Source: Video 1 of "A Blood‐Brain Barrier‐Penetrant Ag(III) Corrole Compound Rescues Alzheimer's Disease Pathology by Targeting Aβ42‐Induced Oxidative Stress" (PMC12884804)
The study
The authors make silver(III) corrole compounds, with and without a morpholino group, and test what they do to rat neuron-astrocyte cultures exposed to amyloid-β (Aβ42) oligomers and to Alzheimer's model mice.

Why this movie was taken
It is the control in a set of four calcium movies; the others show Aβ42 alone and Aβ42 with each compound. The text describes controls as given 0.1% DMSO vehicle. No condition is printed in the frames; the identification rests on the file's caption. The cells are primary cortical cultures from newborn Sprague-Dawley rats, used at day 11-12, loaded with the dye Fluo-4 AM (brighter when calcium rises). The dye is not specific to neurons, and no marker separates neurons from astrocytes. Single panel, widefield fluorescence, shown in false colour, apparently dark purple (dim) to yellow (bright). Recorded for 2 min at 33 frames per second; printed clock apparently min:s, 00:00 to 01:58. Many frames in the file are repeats. Scale bar 100 µm.

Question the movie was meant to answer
What calcium activity, if any, do cells in control cultures show over about two minutes, and in which cells?

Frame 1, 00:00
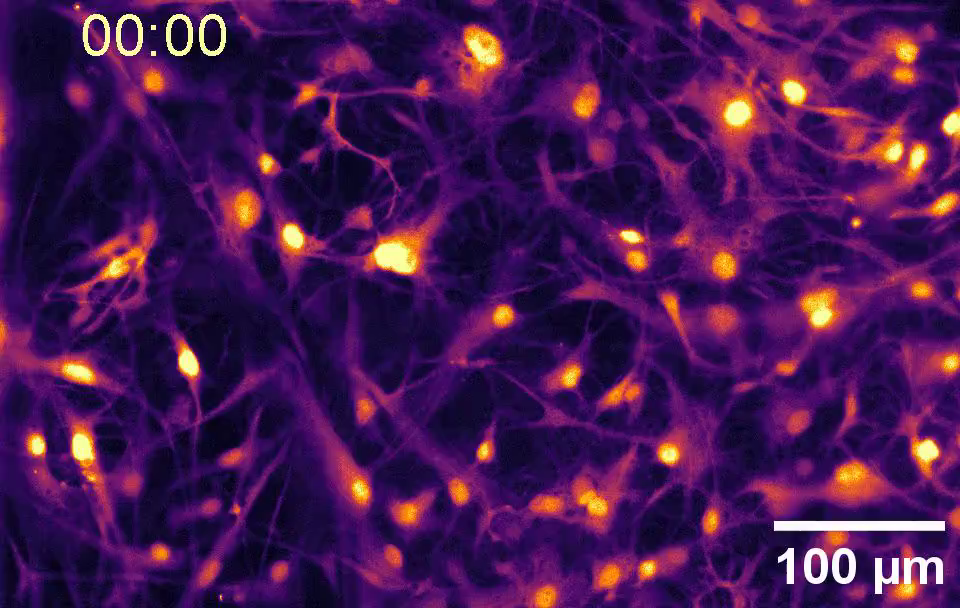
Neurons and astrocytes from newborn rat cortex share this culture, and by day 11-12 such neurons have usually formed working synapses. In a firing neuron, calcium enters through voltage-gated channels and, at excitatory synapses, NMDA receptors. Fluo-4 then brightens within a fraction of a second and fades over about a second or more as pumps and exchangers clear the ion. Synaptic coupling often makes many neurons flash together. Astrocytes mostly release calcium from the endoplasmic reticulum through IP3 receptors, giving slower rises that can spread between cells. This control asks how much of either activity occurs without Aβ42, the baseline against which oligomer-treated cultures are judged.

At the start, the cells form a dense, interconnected layer. Compact, bright bodies roughly 10-20 µm across, several with tapering processes, are probably mostly neurons; the dimmer, broad, branching cells beneath them are probably astrocytes, though shape alone cannot settle this. The long processes and well-filled cell bodies suggest that many cells took up and kept the dye, as intact cells do. Bright bodies are not necessarily active: thickness, dye loading and resting calcium, or calcium overload in a failing cell, also set brightness. Only changes over time within a cell can reveal signalling.

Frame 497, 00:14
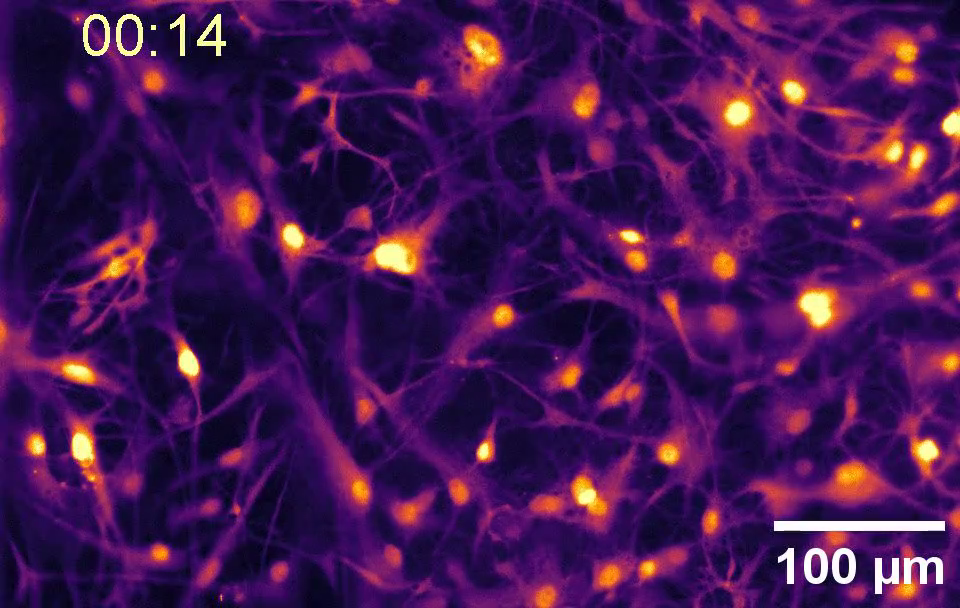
Individual cells are signalling on their own schedules while most of the layer holds steady. A small, compact cell in the upper left, already high in calcium at the start, falls almost to background by about 5-7 s, rises to its peak within about 0.7 s at 9-10 s and has nearly cleared it by 14 s. Its return to so low a baseline shows that pumps and exchangers are working. At the 9-10 s rise, thin processes running tens of micrometres from the body brighten with it. So abrupt a rise in body and processes together fits spikes invading a neuron's branches better than a slower wave of store release, so this cell is probably a neuron firing a burst.

Other cells change more slowly. The upper partner of a touching pair at right climbs from about 3 to 12 s, to the top of the display range, and two bodies in the lower central cluster brighten from the first seconds. Prolonged firing or store release could do this. In a broad branching cell at far left, one process brightens at 7-8 s while its body does not clearly follow. Astrocyte processes are known to raise calcium locally (PMC8216559), so this may be an astrocyte. No culture-wide burst occurs.

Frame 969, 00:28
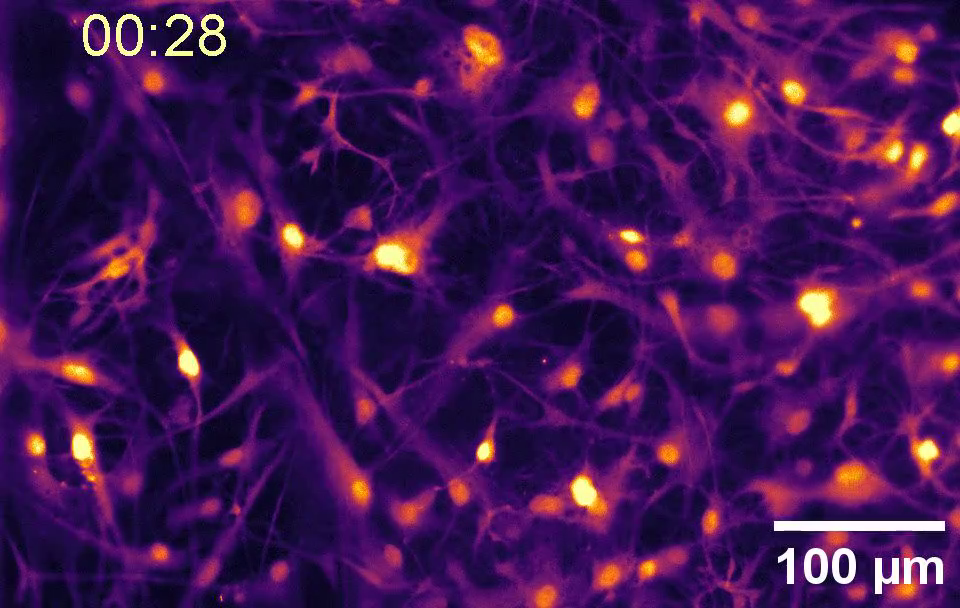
Calcium is still rising in single cells rather than across the network. In the lower central cluster, two touching bodies that had been climbing since the start step up at about 17-21 s. The larger one peaks near 21-22 s and is already falling by 28 s, while the smaller sits at the top of the display range, which could hide a peak or oscillations. So slow a build-up and release suggests prolonged firing or store release rather than one spike. The touching pair at right stays high too, its upper partner also at the display limit.

Near 22 s, a small body at the right margin, below two bright cells, brightens within about half a second, half recovers and rises again at 26 s, as expected of short firing bursts. A faint patch beside the round cell above the lower cluster rises over about a second and fades over more than ten seconds, and the upper tip of the far-left branched cell brightens at 24 s without its body. These small rises fall within a few seconds of each other, so weak coupling is possible, but most cells do not join and no wave runs between them. Several bright bodies dim steadily, through calcium decline or dye bleaching.

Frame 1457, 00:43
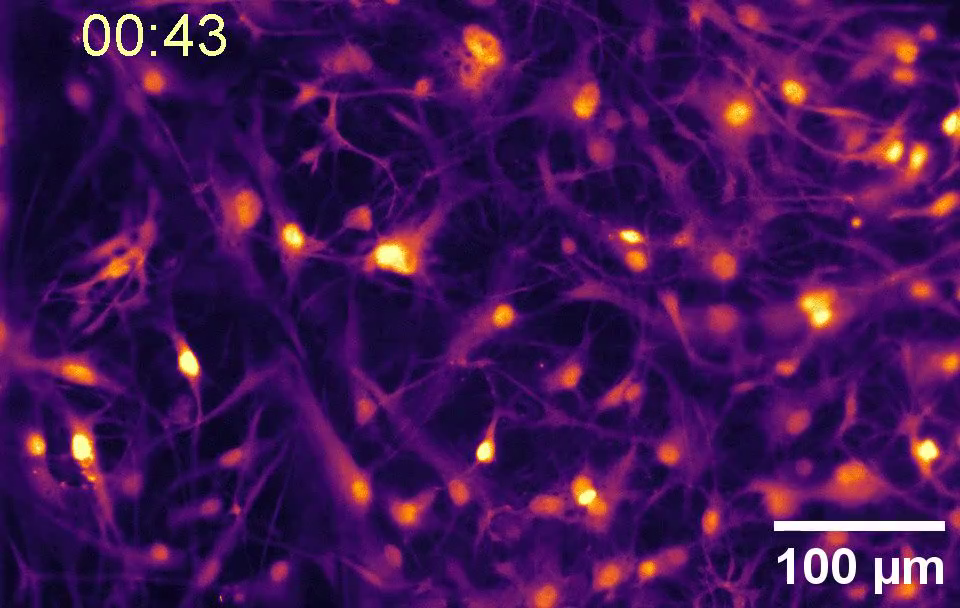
Prolonged calcium elevations are now subsiding, so removal by pumps and exchangers is overtaking entry or release. The lower central bodies fall throughout this interval, and the upper partner of the touching pair at right falls from about 34 s to 43 s while its lower partner barely changes. A large bright cell farther up at right, at the display limit until then, also starts a marked decline at about 30 s. Such unequal losses cannot be bleaching alone. Recovery weakens the earlier suggestion of irreversible calcium overload and fits the end of repeated firing or store release. The pair and the lower cluster lie well over 100 µm apart, yet both climbed over the first 20 s and decline together; a link is possible, but two slow signals can easily match by chance.

Meanwhile, a small round body left of the upper bright pair, dim until now, brightens abruptly at about 38 s. It rises in under half a second, holds for about 2 s and is still well above its baseline at 43 s. The bright pair does not follow, so this event looks local. A rise that fast leans toward a spike burst, with slower pumping afterwards, though store release is not excluded.

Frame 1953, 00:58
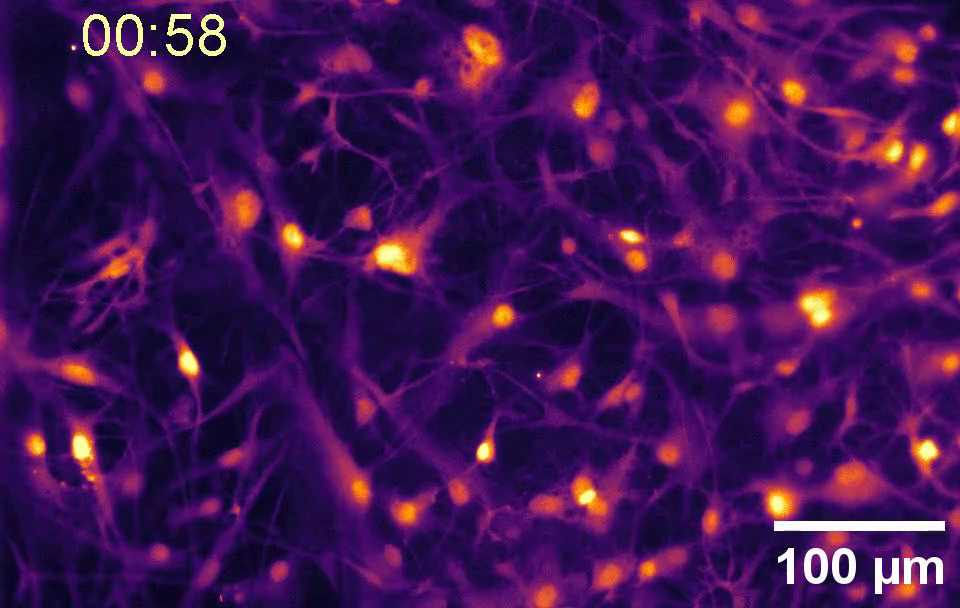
Single cells keep signalling, and some do so repeatedly. Next to the broad cell at lower right, a body that has been creeping upward since about 35 s rises steeply at 45-49 s, peaks around 50-55 s near the display limit and is still high at 58 s. A slow foot, a steeper rise and a long plateau fit store release sustained by further entry, or firing that intensifies. Its broad neighbour keeps dimming, which argues against a spreading wave.

The upper-left cell fires again at 48 s: it rises in under half a second, stays near its peak for more than a second and has nearly cleared its calcium by 55 s. Its thin processes brighten with the body, as before. The lower-right cell had been climbing for seconds by then, so the overlap is probably coincidence. The small round body beside the upper bright pair recovers to near its baseline, then rises abruptly again at 55 s. The small body at the right margin gives several overlapping rises between 44 and 57 s, as a cell firing in repeated bursts would. The upper partner of the touching pair at right also regains calcium slowly from about 45 s, so its earlier recovery did not end its activity.

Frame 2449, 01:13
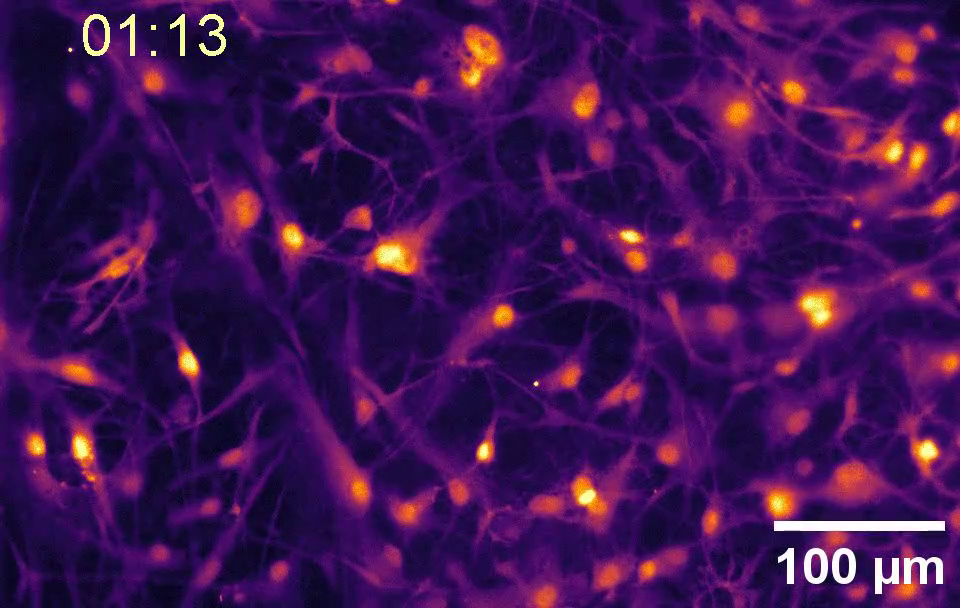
Brief, recoverable calcium signals continue in single cells. The upper-left cell rises again just before 1:00, in under half a second, and is near baseline by about 1:05. Signalling only about 12 s after its 48 s event, it evidently restores low calcium quickly enough to fire repeatedly. Its processes again brighten with the body, still favouring a short burst of spikes. The bright cells just below it do not follow, so there is no sign that it drives them.

The small round body beside the upper bright pair falls until about 1:09, then rises abruptly for a third time and decays again by 1:13. The lower-right body declines slowly with small pauses, so removal exceeds entry or release. The second, smaller rise in the touching pair at right levels off near 1:03-1:05 and then subsides. Near the top, a compact area at the lower edge of a large, mottled body creeps up from about 1:00 and climbs faster from about 1:07, to be clearly higher by 1:13. A rise this slow is unlike the abrupt bursts elsewhere. It may be a small overlapping cell or a local rise within the large one; widefield imaging cannot separate them.

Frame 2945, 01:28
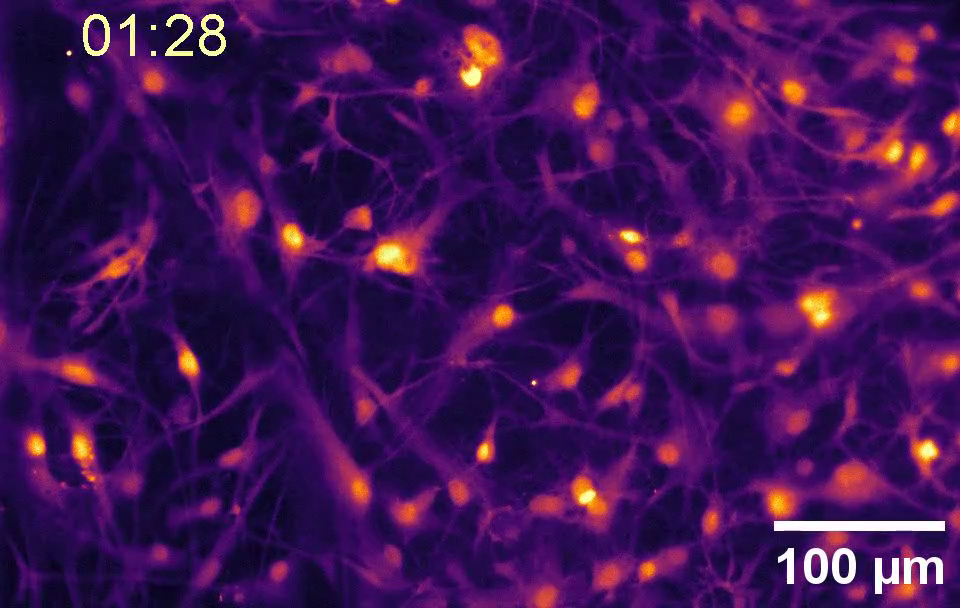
The upper-left cell fires off two more calcium signals, recovering between them. It rises just before 1:14, is close to baseline by 1:19-1:20, rises again at 1:22 and has largely cleared by 1:28. Each rise takes under half a second and each removal about 5 s, as expected when a burst of entry is followed by slower pumping. Its events since 48 s came roughly 12, 14 and 9 s apart; this irregular timing suits spontaneous bursts, although IP3-driven oscillations can also be irregular. A small body beside the round cell to the right of the upper bright pair also rises at 1:14, within a second of it but over 250 µm away, and does not join at 1:22, so chance is likelier than coupling. The small body at the right margin rises separately at 1:16 and again near 1:27.

Near the top, the compact area beside the mottled body climbs until about 1:18 and then sits at the top of the display range, so its true course is hidden. The larger body does not brighten with it. Calcium should spread through one soma within seconds, so a separate overlapping cell now seems likelier. Continued entry or release must keep its calcium high; overload remains possible until it recovers.

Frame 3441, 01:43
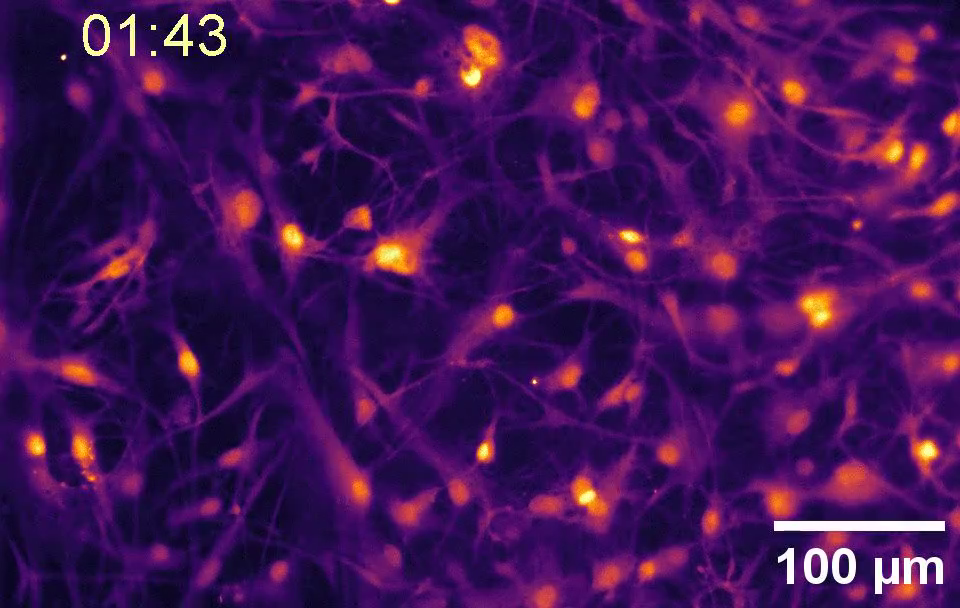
One cell body dominates the activity in this stretch, while longer elevations wind down elsewhere. The small round body beside the upper bright pair gives a small rise at about 1:29 and, before recovering from it, a larger one from 1:33 that peaks near 1:34-1:35. It is falling at 1:38 and remains slightly raised at 1:43. With the rises near 0:38, 0:55 and 1:10, this supports recurrent signalling, and the second step on top of the first shows calcium adding up when events come faster than it is cleared. Rises of about a second followed by slower falls fit firing bursts followed by pumping. The bright pair does not brighten with it, so no recruitment is evident.

The lower-right body loses more calcium signal than its broad neighbour, so recovery rather than bleaching alone is likely. Near the top, the compact area remains at the display limit, leaving both its course and overload unresolved. The upper-left cell shows no new rise, perhaps an ordinary pause given its irregular timing. A small triangular body near the end of its rightward process keeps gaining signal, as it has gradually since early in the movie. That slow drift tracks none of the upper-left cell's bursts, so it is not a clear response to them.

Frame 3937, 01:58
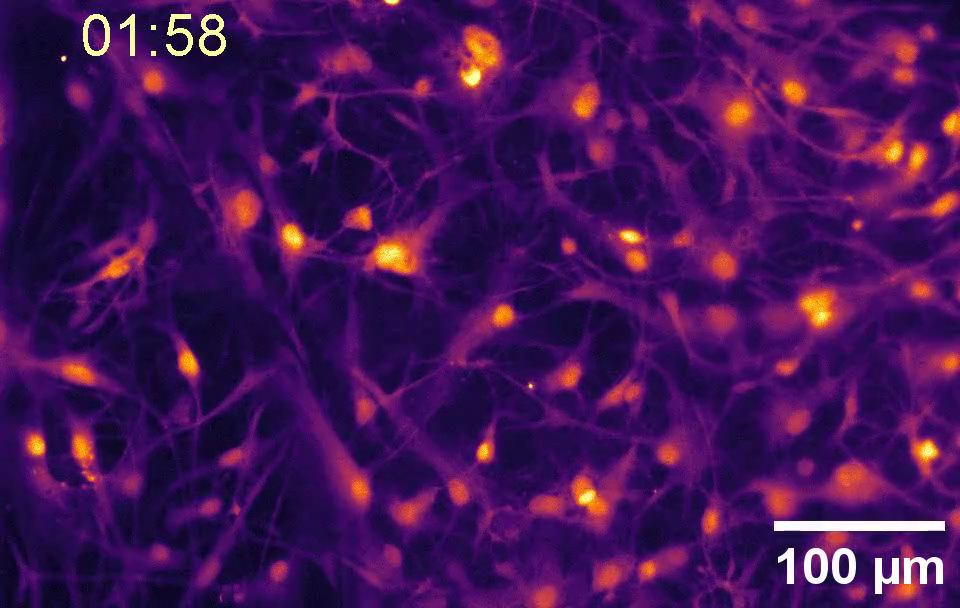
The upper-left cell signals again after about 28 s without a clear rise, supporting the earlier reading of an ordinary pause. It is dim at 1:48, rises in under half a second just before 1:51, peaks within about a second and is most of the way back by 1:58, so its calcium removal still works. The speed again fits a spike burst.

The small round body beside the upper bright pair gives a minor rise near 1:44-1:46, then climbs in steps from 1:52 to 1:55 and stays partly raised. Stepwise growth suggests successive bursts that add calcium before the last is cleared. It starts about a second after the upper-left cell, nearly 200 µm away, but their earlier events did not match, so this overlap is probably chance. The lower-right body keeps recovering, whereas the compact area near the top stays at the display limit, leaving overload possible there.

Over two minutes, this control shows sparse, largely asynchronous and mostly recoverable signals in a minority of cells, with no culture-wide burst. The upper-left cell is probably a neuron, because its processes rise with its body within a fraction of a second. Local rises in the far-left branched cell's processes may be astrocytic. No marker confirms either.

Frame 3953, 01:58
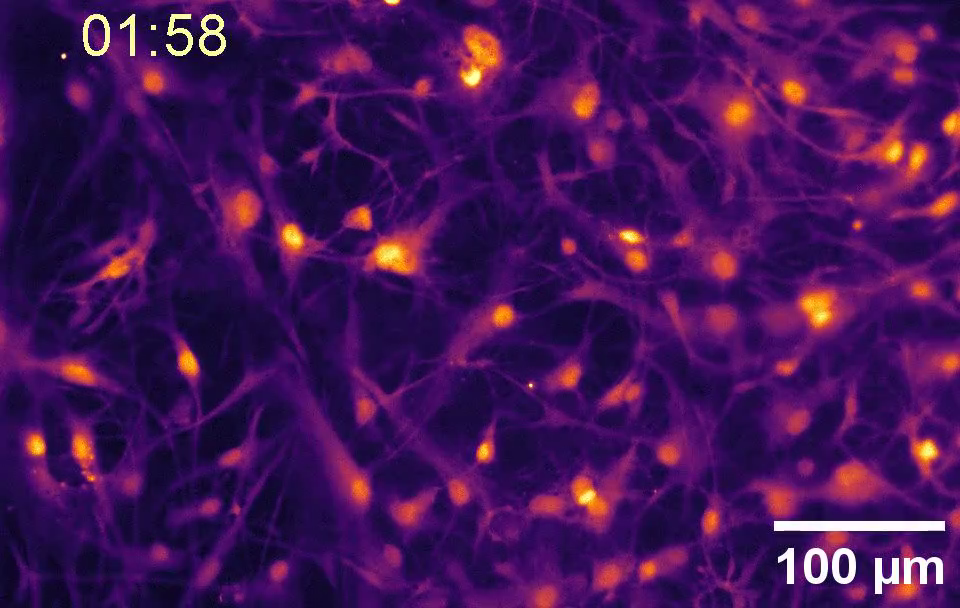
No cell visibly starts or ends a calcium signal in these last frames. The printed clock stays at 01:58, so they cover less than about a second and may include repeated images. Fluo-4 would brighten within a fraction of a second if many neurons fired together, but so short a stretch can't show that the network is silent. It is also too short to follow the slower clearance by pumps and exchangers seen earlier.

The compact area near the top is still high when the recording ends, so this movie can't tell sustained entry or release from calcium overload. The overall reading of the control stands: a few cells signal sparsely and mostly recover, with no visible culture-wide burst. Which of them are neurons or astrocytes remains unproven. Separating the two would need a cell-type marker, and blocking sodium channels with tetrodotoxin would test whether the signals depend on spikes.

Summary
Neurons and astrocytes both raise cytosolic calcium: neurons mainly when spikes open voltage-gated channels and synapses admit calcium, astrocytes mainly by store release. Pumps and exchangers then remove it. Fluo-4 reports this balance, but not its source. Here roughly two dozen cell bodies and process segments, in a field of about 200 candidate bodies, rose abruptly, mostly on separate schedules. Most of the layer held steady or dimmed, chiefly in the first minute, through calcium decline or bleaching.

An upper-left cell, already high at 0:00, rose again near 0:09, 0:48, 1:00, 1:14, 1:22 and 1:51, each time in under a second, mostly clearing within about 5-7 s. A small round body beside the upper bright pair rose near 0:38, 0:55, 1:10, 1:33 and 1:52, with smaller rises between. A small body at the right margin fired repeatedly from 0:22. Longer elevations arose in the lower central cluster and the touching pair at right over the first 20 s and subsided in parallel. A lower-right body rose steeply at 0:45-0:49 and recovered slowly. A compact area near the top climbed mainly from 1:07 and stayed high to the end.

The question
The movie answers this partly. Control cells show sparse, mostly asynchronous and recoverable calcium signals, with no culture-wide burst or wave between cells; a loose cluster of small rises near 0:22 is the nearest thing to coordination. The paper's Aβ42 movie shows about eight bursts shared by many cells, so such events can be seen in recordings of this kind. One field per condition, with different cell layouts and unknown display scaling, cannot establish a typical control rate or an Aβ42 effect. Which cell types signal is only partly answered: the upper-left cell is probably a neuron, and the far-left branched cell may be an astrocyte, but nothing in the movie marks either. Repeated frames and the display limit hide fast details and the peaks of the brightest cells.

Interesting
1. When the upper-left cell signals, its processes brighten with the body along at least 60 µm within about 0.4 s and fade faster than the body. That is fast for a store-release wave and fits spikes invading the branches. Its recurrence, about 9-39 s apart, is certain; the mechanism is likely but untested. Tetrodotoxin should stop spike-driven events, whereas emptying stores with thapsigargin should stop store-driven ones.

2. The compact area near the top stays at the display limit for about 40 s while the large body beside it does not brighten. It may be an overlapping cell with sustained entry or release, or early overload. The persistence is clear; the cause is open. Confocal imaging would separate the cells, and longer recording with a membrane-integrity dye would test for recovery or death.

3. Separate processes of the far-left branched cell brighten at different times, one from 0:07 and another from 0:24, without a clear matching rise in its body. Astrocyte processes are known to raise calcium locally (PMC8216559), but overlapping processes of other cells could look the same. Confidence is moderate for the local rises and low for the cell's identity. An astrocyte marker such as GFAP, stained after recording, would help decide.

